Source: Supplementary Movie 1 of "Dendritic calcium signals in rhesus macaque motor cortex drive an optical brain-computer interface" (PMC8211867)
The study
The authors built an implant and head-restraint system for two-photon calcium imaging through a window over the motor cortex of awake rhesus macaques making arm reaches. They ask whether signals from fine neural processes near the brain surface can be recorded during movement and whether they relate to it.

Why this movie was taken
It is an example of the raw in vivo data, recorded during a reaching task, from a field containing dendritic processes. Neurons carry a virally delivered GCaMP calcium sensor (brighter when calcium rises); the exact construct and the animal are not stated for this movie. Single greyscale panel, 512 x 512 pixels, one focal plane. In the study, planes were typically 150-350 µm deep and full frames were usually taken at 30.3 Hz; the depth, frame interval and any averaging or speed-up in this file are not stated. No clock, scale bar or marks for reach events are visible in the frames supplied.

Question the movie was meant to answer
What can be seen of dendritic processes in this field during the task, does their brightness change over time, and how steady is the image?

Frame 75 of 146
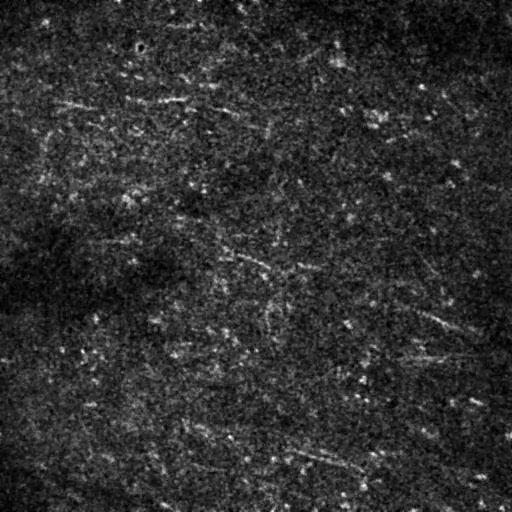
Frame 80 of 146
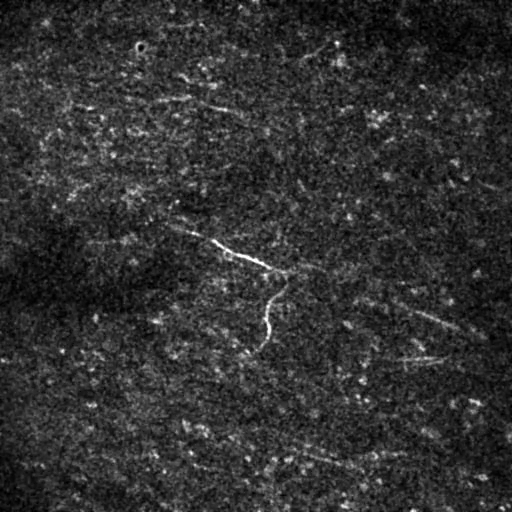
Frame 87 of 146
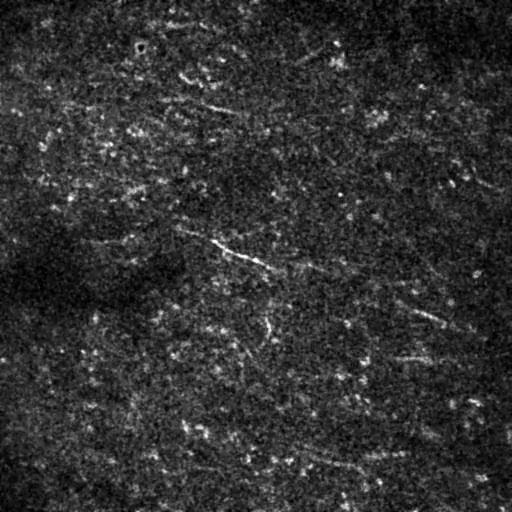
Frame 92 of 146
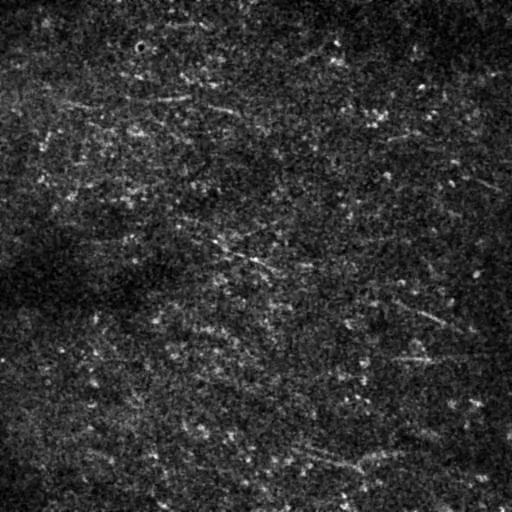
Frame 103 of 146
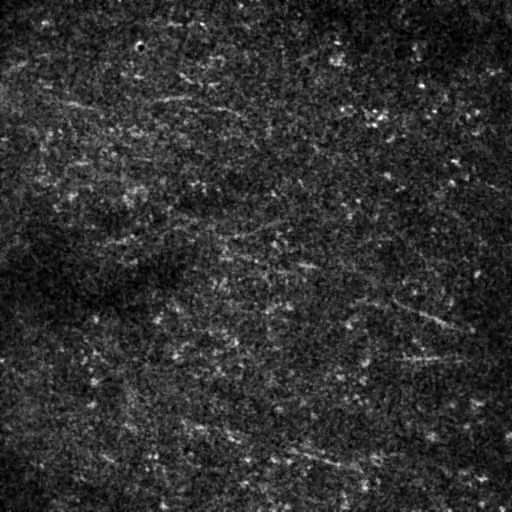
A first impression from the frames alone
Presumed sister branch lights with its partner but goes dark several frames earlier. Both segments emerge by frame 75 and are bright at 79-83. By 87 the sinuous segment is a short arc and by 88 it is nearly gone, while the oblique neurite is still the brightest line nearby at 88. Shared onset with unequal offset would suit one dendrite whose thinner branch clears calcium faster because of its higher surface-to-volume ratio, or whose main branch had extra regenerative entry. The piecewise loss, starting near the junction, also fits a depth shift.

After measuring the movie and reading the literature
One dendrite stretch fades slightly before its neighbour
In one flash in monkey motor cortex, three of four pieces of a curved nerve-fibre stretch lost signal a few movie frames before the straight stretch it appears to join, but the image blurred in the same frames and the cause could not be tested.

What could not be tested comes first. Whether focus, motion, overlap or calcium handling causes this fade needs the red channel, unaveraged frames or a z-stack. None came with the movie, and everything rests on one pair of segments in one event.

The lag itself is there. A straight oblique neurite and a curved stretch joined to it by a visible bend brighten together in frames 74-92. They rise to half height within 0.2 frame of each other, but the curved stretch falls to half at 86.3 and the oblique at 89.5. Injecting the oblique's waveform elsewhere never fell so early (0 of 600), so background noise is not enough. Three of four curved pieces fall before all four oblique pieces. The fourth, the brightest, falls at 88.4 within the oblique's range, and the stub at the oblique's other end is early too, at 87.2. The difference therefore does not cleanly follow the branch. The movie also behaves like an eight-frame running mean, more than twice the lag.

The picture is disturbed in the same frames. Bright puncta chosen from other times lose a fifth of their mean peak and half recover by 86.9, in three of three field-wide events, and they spread more than they lose light. That suggests movement or defocus. Three results count against making this the whole cause: the path was brightest when blur peaked; puncta near the two segments recover together, so no differential focus change was found; and only 39% of puncta fall strongly while 13% rise. An overlapping neurite would fit the oblique's raised later baseline, but its sideways shift is no larger than the wander of the fading curved pieces, and correcting the baseline leaves the lag.

I put focus, motion and overlap first at about 45%, faster clearance in a thinner branch at 20%, two cells at 20% and amplitude effects at 15%. 'Artefact' is thus a plurality verdict, not a demonstration. Eighty other structures in the same event fade over 85.7-90.4, so the spread is ordinary, although single spots are noisier.

In the material read, the paper neither reports nor plots this. Fig. 5a looks like the same field. The authors told reviewers that Z motion was not directly observable and that they could not assign regions to cells. Diameter effects on dendritic calcium (PMC4107854) and depth-motion artefacts (PMC12121936) are already in print. What is left as new is at most one unreplicated macaque example.

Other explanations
1. Faster clearance in a thinner sister branch of one dendrite, about 20%. Tests needed: diameter, identity in a z-stack, repeated events; none could be run. For: shared onset, visible continuity, 3 of 4 pieces early, and -2.5 frames at matched peak in a regression on non-independent positions. Against: 1 of 4 pieces keeps pace; the oblique's own stub is early; one event; width is blur-limited.
2. Two cells that touch or cross in projection, about 20%. Test needed: z-stack. For: single plane, other lines cross here and one continues right from the bend. Against: continuous bend, equal onset.
3. Amplitude-dependent readout (visibility, sensor non-linearity, clipping), about 15%. For: peak correlates with fall-half over all positions (rho 0.48, p 0.01). Against: not significant within either segment (rho 0.09, 0.45); whole-segment flank pixels keep the lag.
4. Extra regenerative entry in the main branch: included in 1; not separable under 8-frame averaging.
Field comparison: 80 other structures brightening in this event, chosen by their brightness at frames 80-84, have individual fall-half 85.7-90.4 (10-90%, median 88.2), so both segments lie in the ordinary range. Those single-spot times are noisier than the segment means, so this does not cancel the lag.

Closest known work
Nearest opened, for the mechanism: PMC4107854 (keyword passages), models of how dendritic diameter sets calcium peak, citing others for effects on decay. Same: surface-to-volume idea. Differs: mainly Purkinje models; predicts larger peaks in thin branches, whereas most of the sinuous piece is dimmer. Nearest opened, for the confound: PMC12121936 (keyword passages), z-plane movement gives synchronised positive or negative false signals in axons and dendrites. Differs: mouse, no branch-offset question.
Abstracts only, not opened: PMC6974354 (mouse layer 5 tuft signals largely widespread and correlated); PMC13537764 and PMC13612898 (mouse frontal tuft calcium during movement).
Left as new: at most one unreplicated example in macaque of unequal offset along a presumed dendrite. My searches found no macaque paper on it, which is a limited search.

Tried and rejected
Background noise alone: rejected (0 of 600). Baseline choice: rejected. Clipping as sole cause: disfavoured by whole-segment flanks, though piecewise flanks overlap. Whole-frame in-plane drift: 0.05 px or less, but fixed pattern could pin this; tile medians near 0.1 px or below, estimator recovered a known shift to about 0.05 px, while the single local window failed in x (nan) and read -0.85 to +0.87 px in y, so is not used. Permanent depth step at 83-88: not found, only slow reversible drift. Differential focus near the two segments: not found. Exponential fits gave tau 7.0 v 3.7 frames, but pieces range 5.7-9.4 and 1.1-7.6 with plateau trading off, so not relied on; direct kernel inversion too noisy. Dark spot near the top: no use as focus marker.

